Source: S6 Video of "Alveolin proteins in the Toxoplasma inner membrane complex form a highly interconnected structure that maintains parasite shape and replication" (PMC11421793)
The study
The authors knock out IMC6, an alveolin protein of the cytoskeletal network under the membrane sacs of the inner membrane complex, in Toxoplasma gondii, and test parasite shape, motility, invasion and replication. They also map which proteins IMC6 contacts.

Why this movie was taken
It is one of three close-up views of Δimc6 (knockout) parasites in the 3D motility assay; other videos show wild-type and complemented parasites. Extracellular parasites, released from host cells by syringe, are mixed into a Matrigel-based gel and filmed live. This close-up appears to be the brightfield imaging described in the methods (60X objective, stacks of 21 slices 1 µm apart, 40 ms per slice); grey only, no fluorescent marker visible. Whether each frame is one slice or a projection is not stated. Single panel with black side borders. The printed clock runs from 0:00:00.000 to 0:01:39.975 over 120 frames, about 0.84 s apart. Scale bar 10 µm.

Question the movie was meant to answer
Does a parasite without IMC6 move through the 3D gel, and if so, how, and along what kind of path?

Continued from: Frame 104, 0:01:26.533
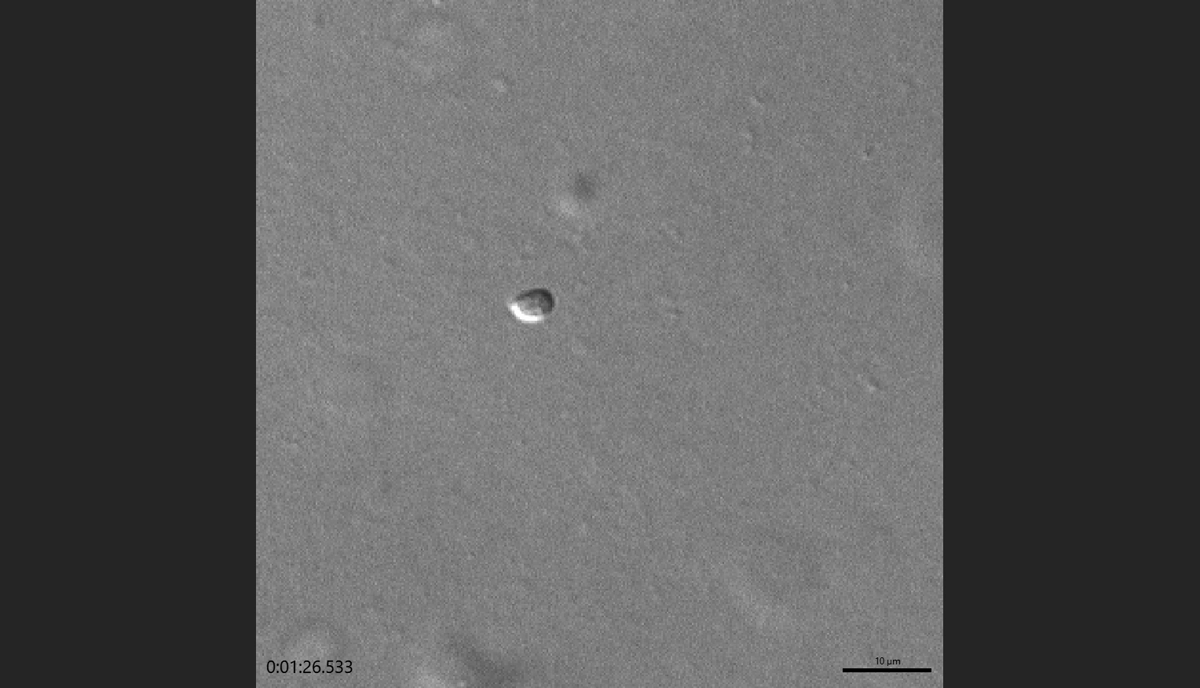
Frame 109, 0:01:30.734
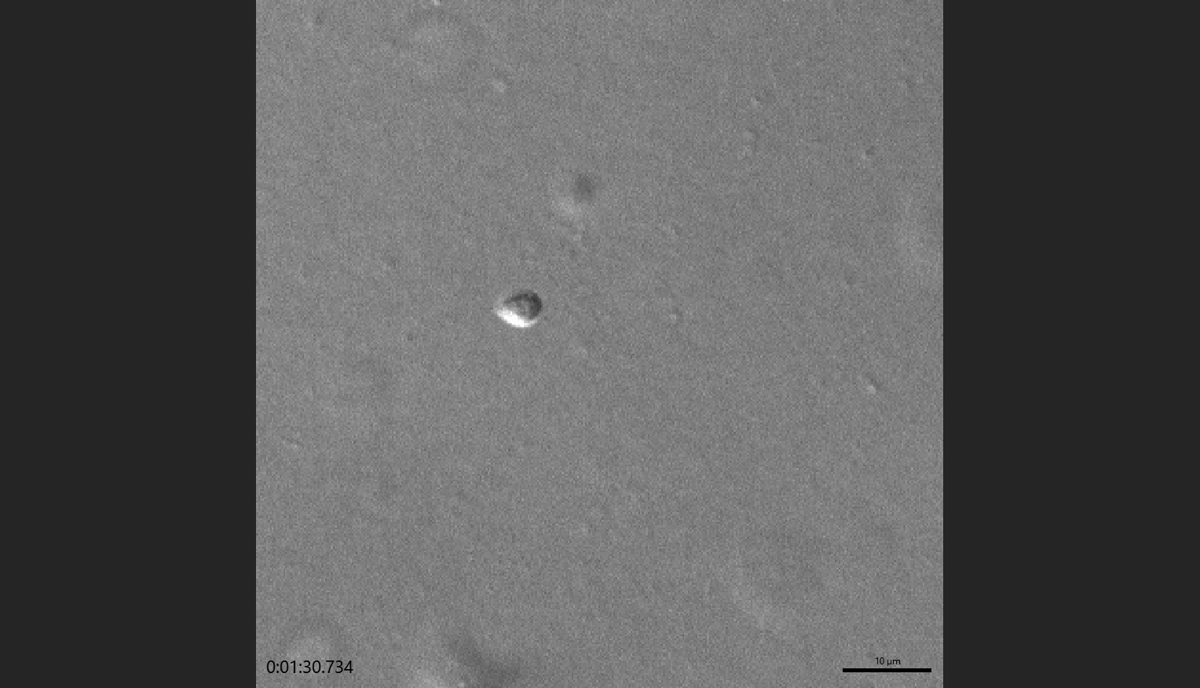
The knockout parasite has picked up speed again, so the preceding creep was a slow phase, not its motor running down. It starts at about 0.2 µm/s, rises to roughly 0.4 µm/s near 89-90 s and then eases, with the body advancing about 1.3-1.5 µm pointed end first. This run is steadier than the burst near 70 s; at its peak it falls somewhat short of the mean wild-type speed of about 0.6 µm/s (PMC3906025). The body stays about as wide while it accelerates, so width alone does not set the speed; fluctuating adhesion or motor engagement, or local variation in gel density, probably contributes. The neighbour stays put.

The lopsided profile gives way to a more even teardrop. From about 89 s its front and one flank begin to lose their sharp edge and the internal granules blur together, while the rear stays crisp. That suits the apical end starting to tilt out of the focal plane, perhaps as part of a roll; cortical flexing alone would not blur it. The track drifts only about 0.4 µm sideways, toward the formerly domed flank, too little to show a helical turn.

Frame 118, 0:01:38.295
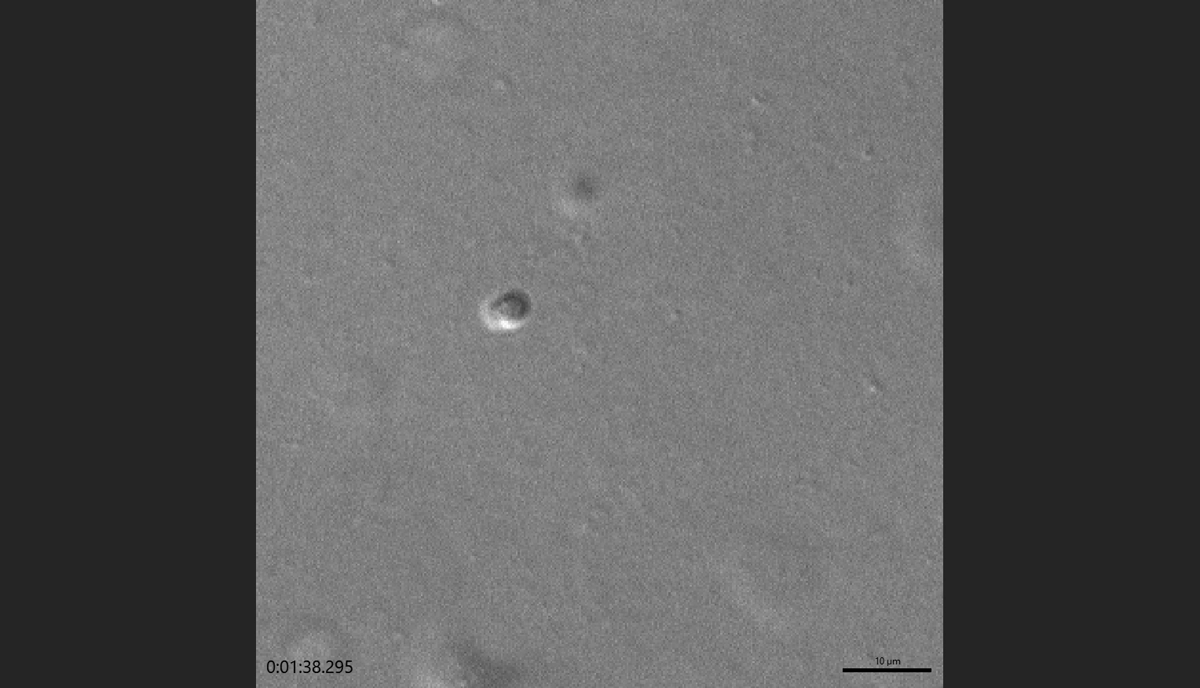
The knockout parasite is still gliding in the same direction but has slowed again, to roughly 0.15-0.2 µm/s. Its rear advances about 1.2 µm over 7.6 s with no burst or full stop, and the neighbour stays put, so the motor is still producing net forward force. The front appears to gain slightly more, but its blurring makes that excess unreliable.

The tapered apical end is gradually replaced by a broad, blunt, blurred front, clearest after about 35 s into this minute, while the rear stays comparatively well defined. This suits an apical end tilting out of focus, so the cell may be turning along the viewing axis, and some of the slowing may be motion hidden in depth. Rounding of a soft cortex could contribute, but would not by itself explain a blurred front.

Since leaving its stall at about 68 s, this parasite has covered roughly 8 µm in fits and starts. Its visible track shows no corkscrew, although out-of-plane turning cannot be excluded, and one cell cannot establish the mutant's usual behaviour.

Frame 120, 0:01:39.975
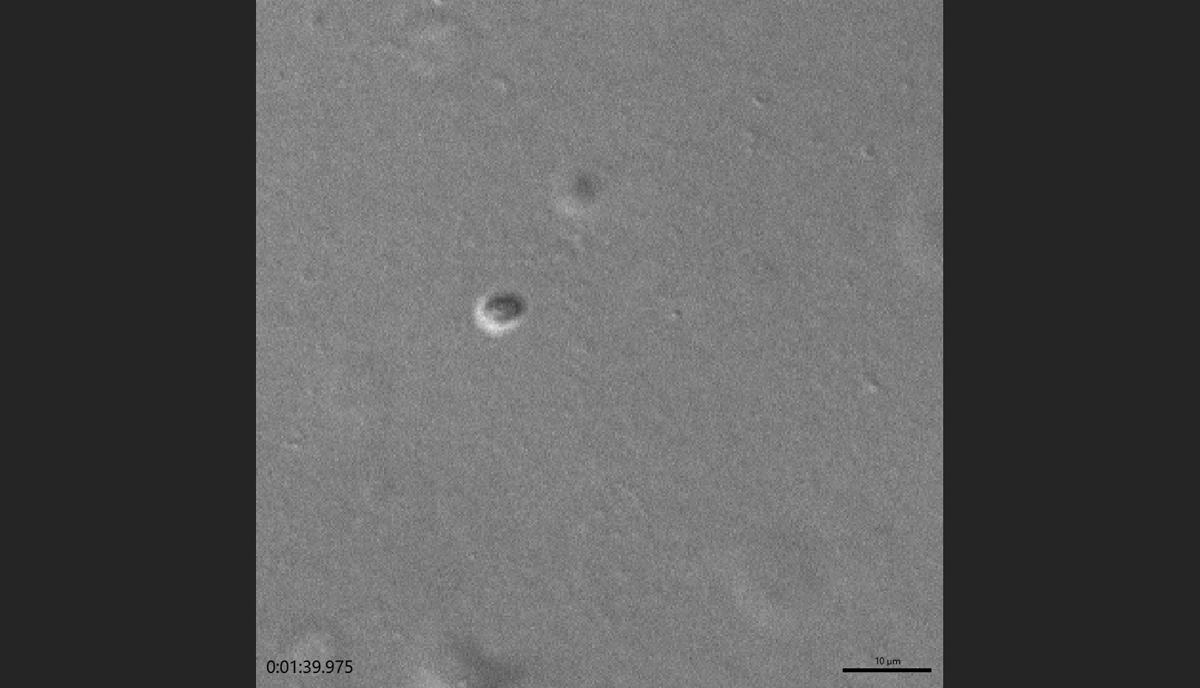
The knockout parasite ends the movie with another forward step, so its motor is still working after the latest slow phase. It creeps at about 0.2 µm/s for the first 0.84 s, then the whole cell advances by roughly 0.5-0.6 µm in the next, a brief speed near 0.7 µm/s, while the neighbour stays put. One frame-to-frame step cannot show whether this would become a sustained run. Stop-and-go advance probably reflects adhesions that engage and slip, or uneven gel resistance.

During the step, the rear becomes a flatter oval and the rim forms a smooth, soft crescent around the front and one flank. The flank that had stayed sharp now blurs as much as the front, so more of the body has left the focal plane and the cell resembles its defocused neighbour. This supports a turn into the depth of the gel, which would hide part of its path; a roll or cortical flexing could add to the change of shape.

Overall, this Δimc6 cell can glide, covering roughly 8-9 µm in about 32 s, but in fits and starts along a short visible path with no corkscrew. Whether that reflects losing IMC6 requires comparison with many wild-type and complemented cells.

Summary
A Toxoplasma tachyzoite glides when actin-myosin motors, anchored beneath the plasma membrane at the inner membrane complex, pull on adhesins that grip the matrix. The alveolin network, which lacks IMC6 here, normally helps hold the cell as a curved, slender crescent. This knockout cell is instead a swollen teardrop, although tilt may exaggerate its roundness. It holds position until about 32 s, with only a slight change of profile at about 10 s that largely reverses near 20 s, probably a small roll or flex and back. From 32 to 68 s its pointed, presumably apical end swings round while the wide rear barely advances. At 68-71 s it breaks free, moving about 2 µm and turning further. It then glides pointed end first at varying speed: slowing to under 0.2 µm/s after 72 s, creeping at about 0.1 µm/s until 87 s, reaching about 0.4 µm/s near 90 s, slowing again, and stepping forward at the end. It covers roughly 8-9 µm after the stall while its profile keeps changing, probably through rolling, tilting or cortical flexing. From about 89 s its front, and at the end most of the cell, slips out of focus, so it is probably heading into the depth of the gel.

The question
The movie answers partly. It clearly shows that this parasite can move without IMC6: between 63.9, 86.5 and 99.98 s the whole cell advances while its blurred neighbour stays put. It moves pointed end first, in fits and starts, after more than a minute of near-stationary pivoting (0, 26.0 and 63.9 s). The visible path turns early and then runs nearly straight, with no corkscrew loop. The path in depth is unresolved: the late loss of focus points to out-of-plane travel, and the track may be too short for a full helical turn. Apart from one burst near 1.8 µm/s, it moves below the mean wild-type speed of about 0.6 µm/s (PMC3906025). Pausing alone is not a mutant trait, since the moving parasites in the study's wild-type and complemented close-ups also stand still for long periods; that wild-type cell is a slender crescent that bends through a curved path of about 20 µm. One cell cannot show whether slow or straight movement is typical, or caused by IMC6 loss.

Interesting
1. The cell reorients by roughly 90° in total, about half by slow pivoting around its wide rear and half during the burst at 68-72 s. During the pivot the rear may be wedged or adherent while the front lacks firm grip. The turn is clear; the cause is a guess. Traction mapping with beads in the gel, with and without cytochalasin D, would test whether actin drives it and where force is applied.

2. Lopsided and more symmetric profiles alternate (13.4, 26.0, 70.6, 74, 86.5, 90.7 s), and the first change largely reverses. The cell may be rocking or rolling with some residual curvature, or its soft cortex may be flexing. I moderately favour rolling. Fast 3D imaging with a cortical marker and an off-axis organelle marker would separate them.

3. Speed rises and falls without a matching change in visible width, so width alone probably does not set it. In other work, wild-type parasites form at least one constriction, fixed in the matrix, per body length travelled, and parasites without the adhesin MIC2 lack it and often move in an erratic stop-and-start pattern (PMC9839348). This cell travels about a body length while in focus with no clear fixed constriction, so a poor grip is possible; adhesion slip, pulsed motor activity or uneven gel could all explain the speed changes, and confidence is low. Traction mapping, calcium reporter imaging, varied gel density and matched wild-type and complemented cells would help distinguish these.

